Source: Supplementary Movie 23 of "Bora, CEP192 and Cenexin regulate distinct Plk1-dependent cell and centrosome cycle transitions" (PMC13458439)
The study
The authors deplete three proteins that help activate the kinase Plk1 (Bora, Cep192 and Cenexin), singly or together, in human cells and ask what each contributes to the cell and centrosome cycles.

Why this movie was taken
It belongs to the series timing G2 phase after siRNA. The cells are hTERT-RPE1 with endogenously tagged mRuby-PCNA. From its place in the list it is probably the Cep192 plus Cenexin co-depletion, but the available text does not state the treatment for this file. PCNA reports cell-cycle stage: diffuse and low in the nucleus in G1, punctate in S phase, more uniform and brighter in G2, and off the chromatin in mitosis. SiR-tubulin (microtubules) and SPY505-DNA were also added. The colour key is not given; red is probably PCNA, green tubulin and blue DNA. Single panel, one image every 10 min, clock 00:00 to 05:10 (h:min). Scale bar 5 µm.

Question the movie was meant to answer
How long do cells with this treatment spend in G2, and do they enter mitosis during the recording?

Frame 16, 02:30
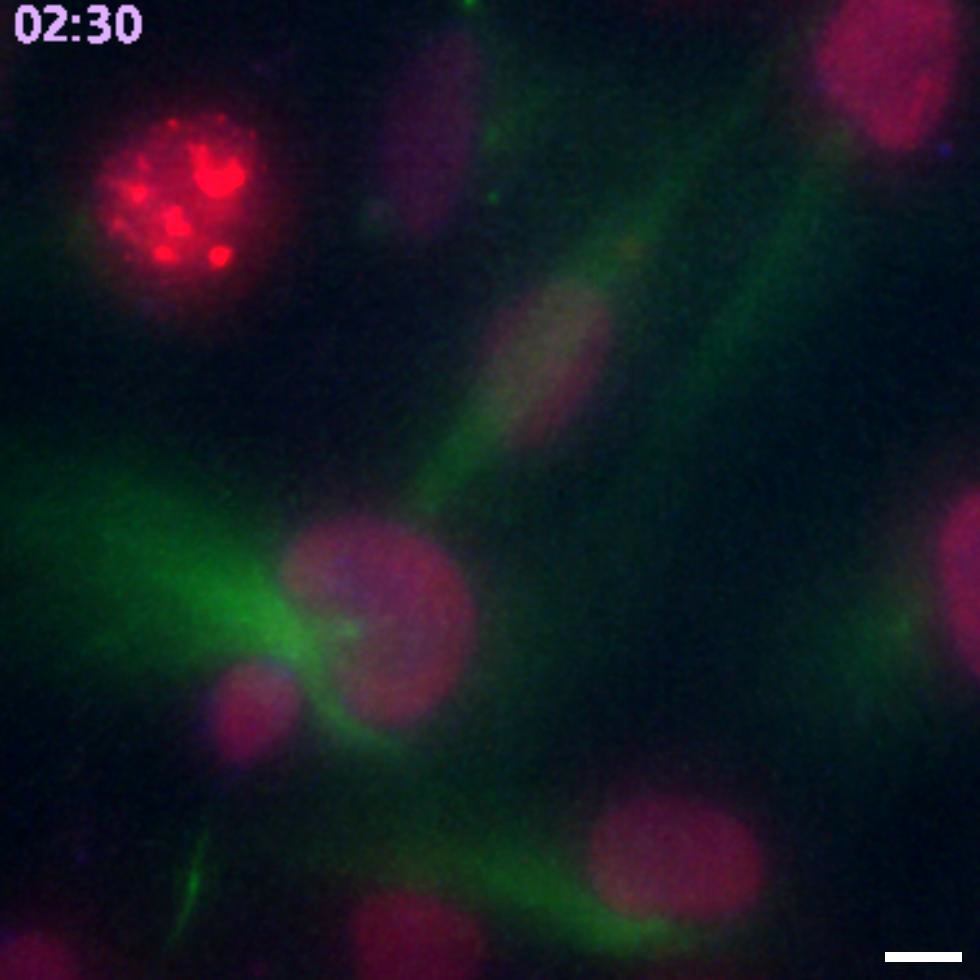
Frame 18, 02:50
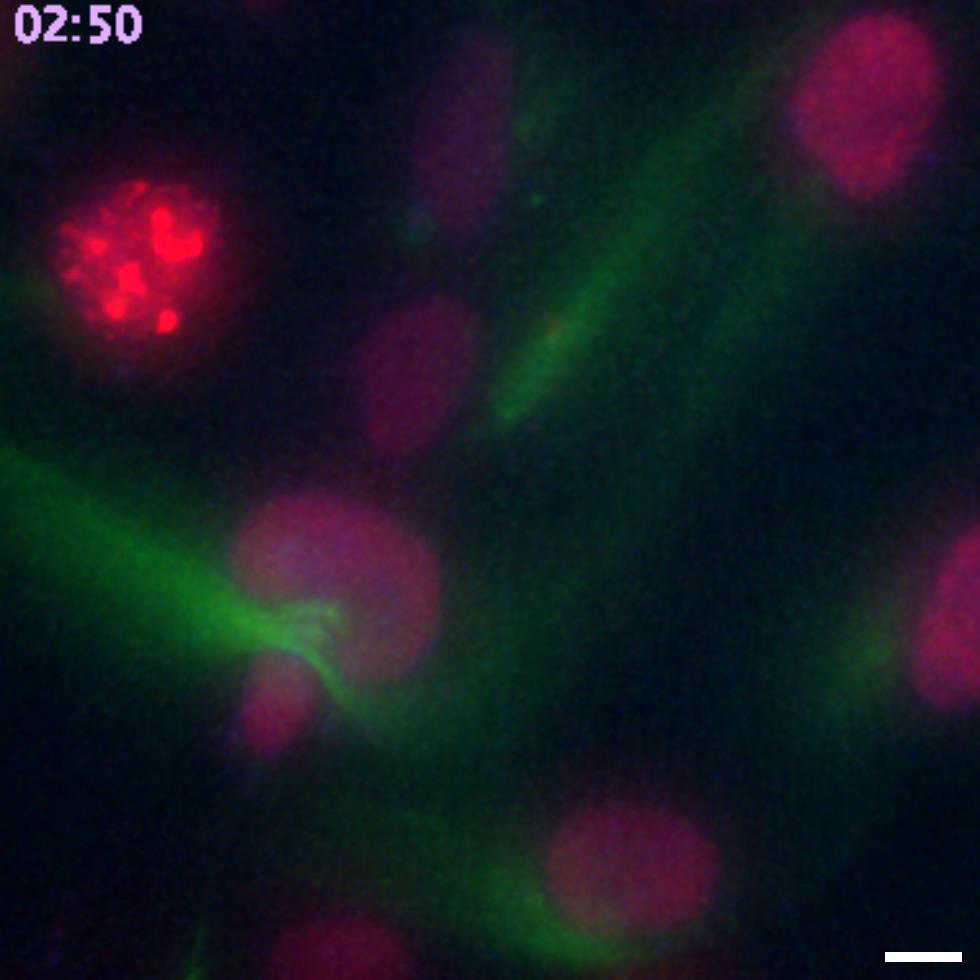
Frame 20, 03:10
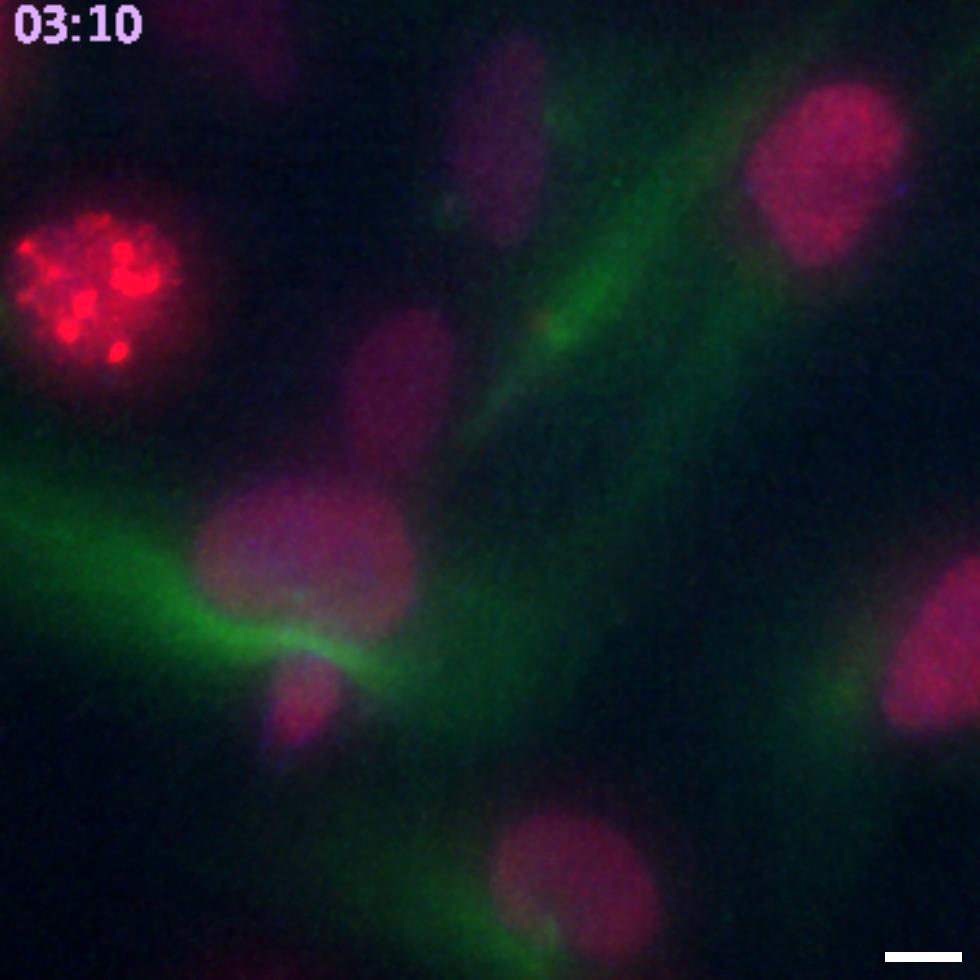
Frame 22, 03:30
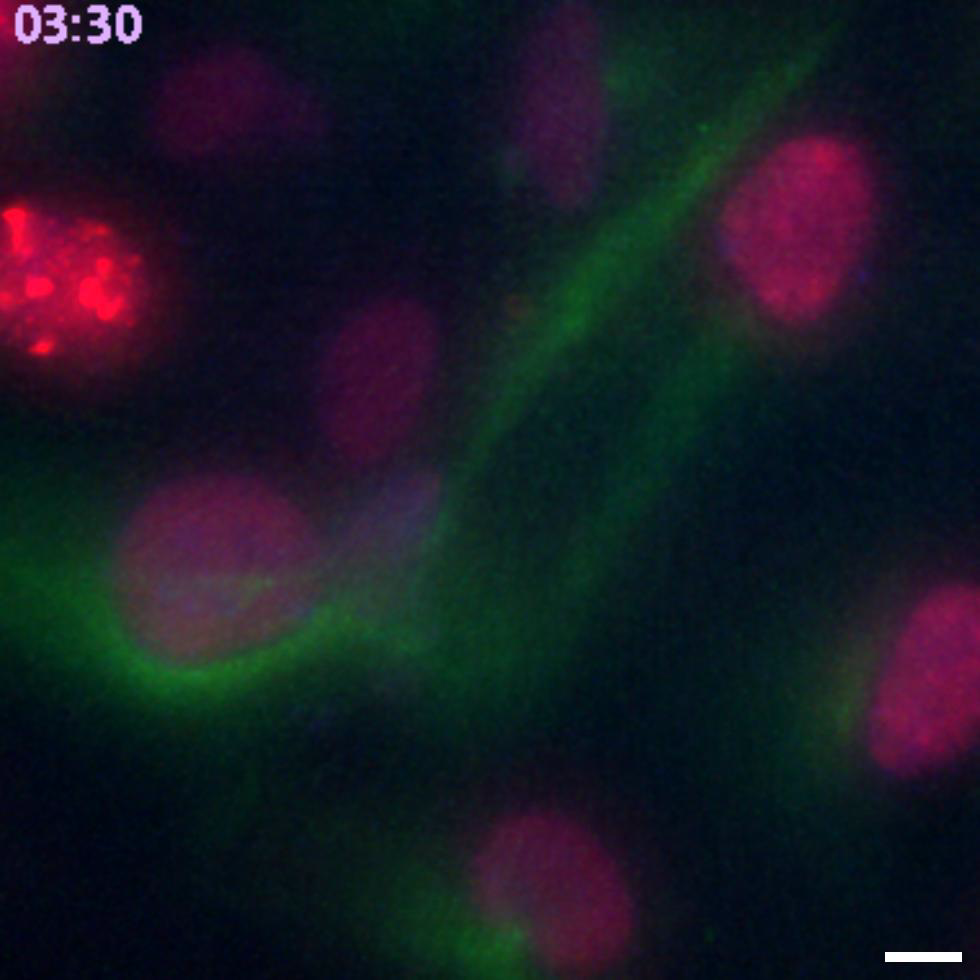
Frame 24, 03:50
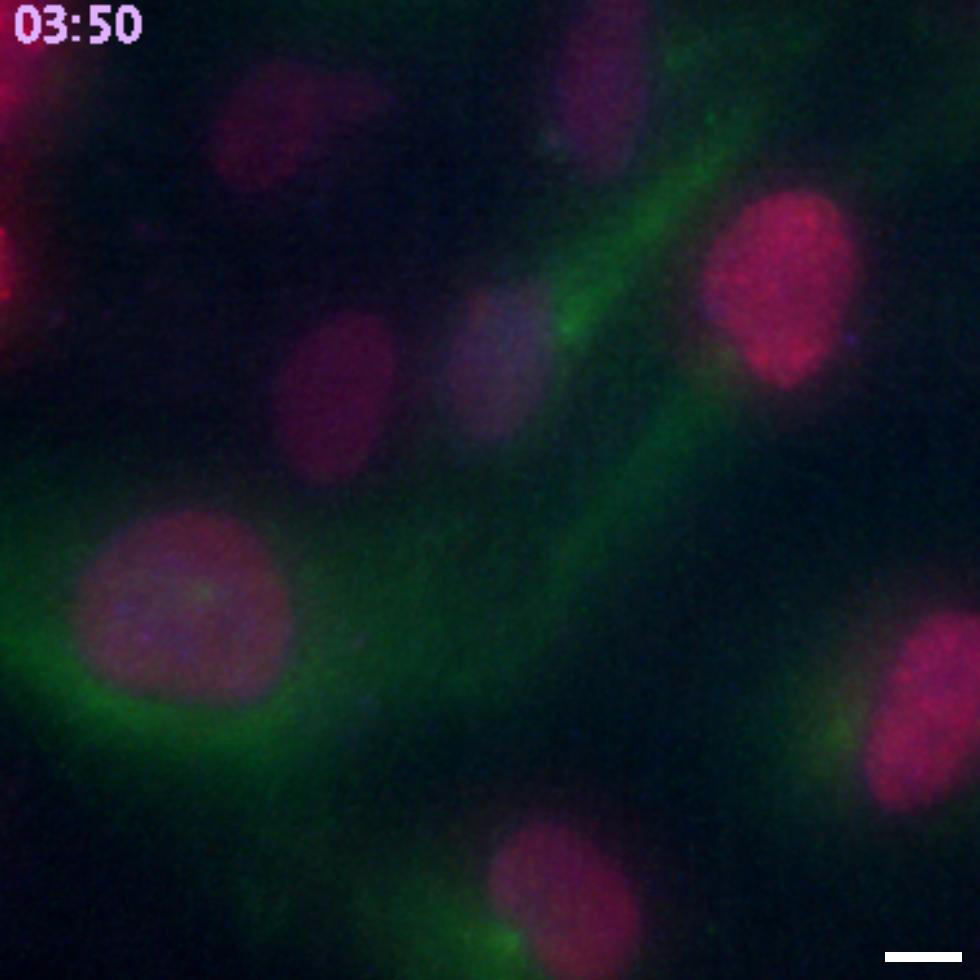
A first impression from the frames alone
PCNA and DNA separate within one squeezed nucleus: DNA leads, PCNA stays at the rear. Seen: as the G1 nucleus narrows at the crossing, its compact rear is bright in PCNA, while the part reaching into the gap shows DNA with little PCNA (clearest at 02:50-03:20). At 03:30 the emerging nucleus is DNA-positive and PCNA-dim, and it still looks more DNA-weighted than it did before the squeeze. Known: thinning alone should dim both signals together, and soluble nuclear proteins normally mix quickly. Inference: the constriction may hold nucleoplasm back while chromatin is pulled through, or a brief envelope rupture may let some PCNA out before repair. A lasting leak is not supported, because the notes found similar total PCNA afterward. Overlap with the large nucleus and different focus between channels are the main alternatives.

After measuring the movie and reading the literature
A squeezed nucleus: DNA leads, PCNA lags
In one newborn cell whose nucleus squeezed past a larger neighbouring nucleus, the leading part showed DNA with little of the protein PCNA while PCNA stayed bright at the back; why this happened could not be tested.

One newborn G1 nucleus, in one movie, passed a much larger G2 nucleus indented by a microtubule bundle. The decisive tests of cause (calibrated z-stacks, fast imaging, rupture and envelope markers) cannot be run on this file, so what follows separates what is seen from what is guessed.

Seen. In frames 16-21 the PCNA image shows a compact bright rear body, while the DNA image continues from it into the notch. In 6 of 6 of these frames PCNA:DNA falls from 2.3-2.7 at the rear to 1.1-1.55 towards the gap, 1.7-2.1 fold. In 24 isolated nucleus-frames the end-to-end difference had a median of 1.11 and a maximum of 1.62, though measured in broader zones. The large nucleus has a ratio of 1.67-1.92, so overlap does not explain the dip, and tubulin bleed is too weak to do so alone.

Measurements against a simple squeeze effect: a gradient of 1.3-1.4 was present before contact; about 1.4-1.6 remained after emergence; the ratio also dips at the extreme rear; and the unsqueezed large nucleus has its own rim-to-centre difference.

The emerged nucleus also differs overall. Its core ratio is 1.12-1.18 against 1.82-2.00 before, a larger fall than for all nuclei together. Movie 15 turned out to continue the same field, and the ratio stays low there for ten hours. Core PCNA fell and core DNA rose. Wide-mask PCNA did not fall, but the mask grew, so this neither proves nor excludes loss.

Guessed. The gap may have let chromatin through while holding PCNA back (about 40%). Flattening, focus and dye uptake could make much of the pattern (30%). Rupture with a chromatin hernia (22%) has no visible cytoplasmic rise, but a dilute leak could be missed. A hidden second nucleus (8%) cannot be excluded across the 10-min jump between frames 21 and 22.

The paper uses the movie to time G2. Fig. 3, the searched text, legends and review file do not mention the event; Fig. S3 was unavailable. The nearest source opened is a review reporting that constrictions exclude mobile nuclear factors from compacted chromatin; the primary papers could not be opened. What might be new is only the setting and the protein. Two independent movies, sampled sparsely, held no comparable event, so repetition is untested.

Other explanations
1. Geometry, focus and dye uptake (about 30%). For: gradient before and after the squeeze, DNA overhang at the rear, core DNA signal up (32-38 to 43-51, and 39 to 68 in Movie 15), unsqueezed nuclei reach 1.6 fold. Against: the passage gradient is larger than every control (methods not matched), and core PCNA also falls (60-74 to 50-60). 2. Envelope rupture or chromatin hernia with some PCNA loss (about 22%). For: PCNA-poor DNA protrusion, lasting low ratio, lower core PCNA. Against: local red background did not rise (9.7-14.5 before, 11.0 at frame 22, 7.1-10.1 after), although a leak diluted in a large cell could be missed; no re-import seen; the faint patch left at frame 22 is not PCNA-selective (red 13, blue 14). 3. A second, hidden PCNA-poor nucleus, with tracking switched between frames 21 and 22 (about 8%). For: the front ratio in frame 21 (1.1) equals that of the emerged nucleus, and the jump spans 10 min. Against: only one nucleus emerges and no PCNA-bright remnant stays behind.

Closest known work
Nearest opened: PMC12867410, a 2026 review (passages read), which states that constrictions compact chromatin while excluding mobile nuclear factors such as DNA repair proteins, citing Irianto 2016. Same: mobile protein parts from chromatin in a narrowed nucleus. Left as new, if real: PCNA, a newborn cell, and a neighbour's nucleus rather than a made pore. The primary papers PMC5156542 and PMC5262636 (Irianto 2016, 2017) were attempted and not available, so their details, including whether PCNA was tested, are unchecked. PMC11574006 (passages read): advancing and trailing halves differ during constriction, condensates favour the trailing half. PMC12583611 (passages read): rupture in channels seen by NLS leakage, with chromatin leakage; no rupture is shown here.

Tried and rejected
Overlap with the large nucleus as sole cause. Tubulin bleed as sole cause (slope 0.10-0.19, bright bundle away from the notch has little blue). Global drift as the whole cause of the lasting step (the all-nuclei set changes as cells enter and leave). Fixed channel shift (mean 1.5, -1.2 px, but spread 3.8, 2.4 px). Discarded: totals for frames 15-16, merged with the large nucleus; a first segmentation with no output. Withdrawn: any statement that the nucleus did or did not start S phase (not measured). Treatment effect: untestable with one event.

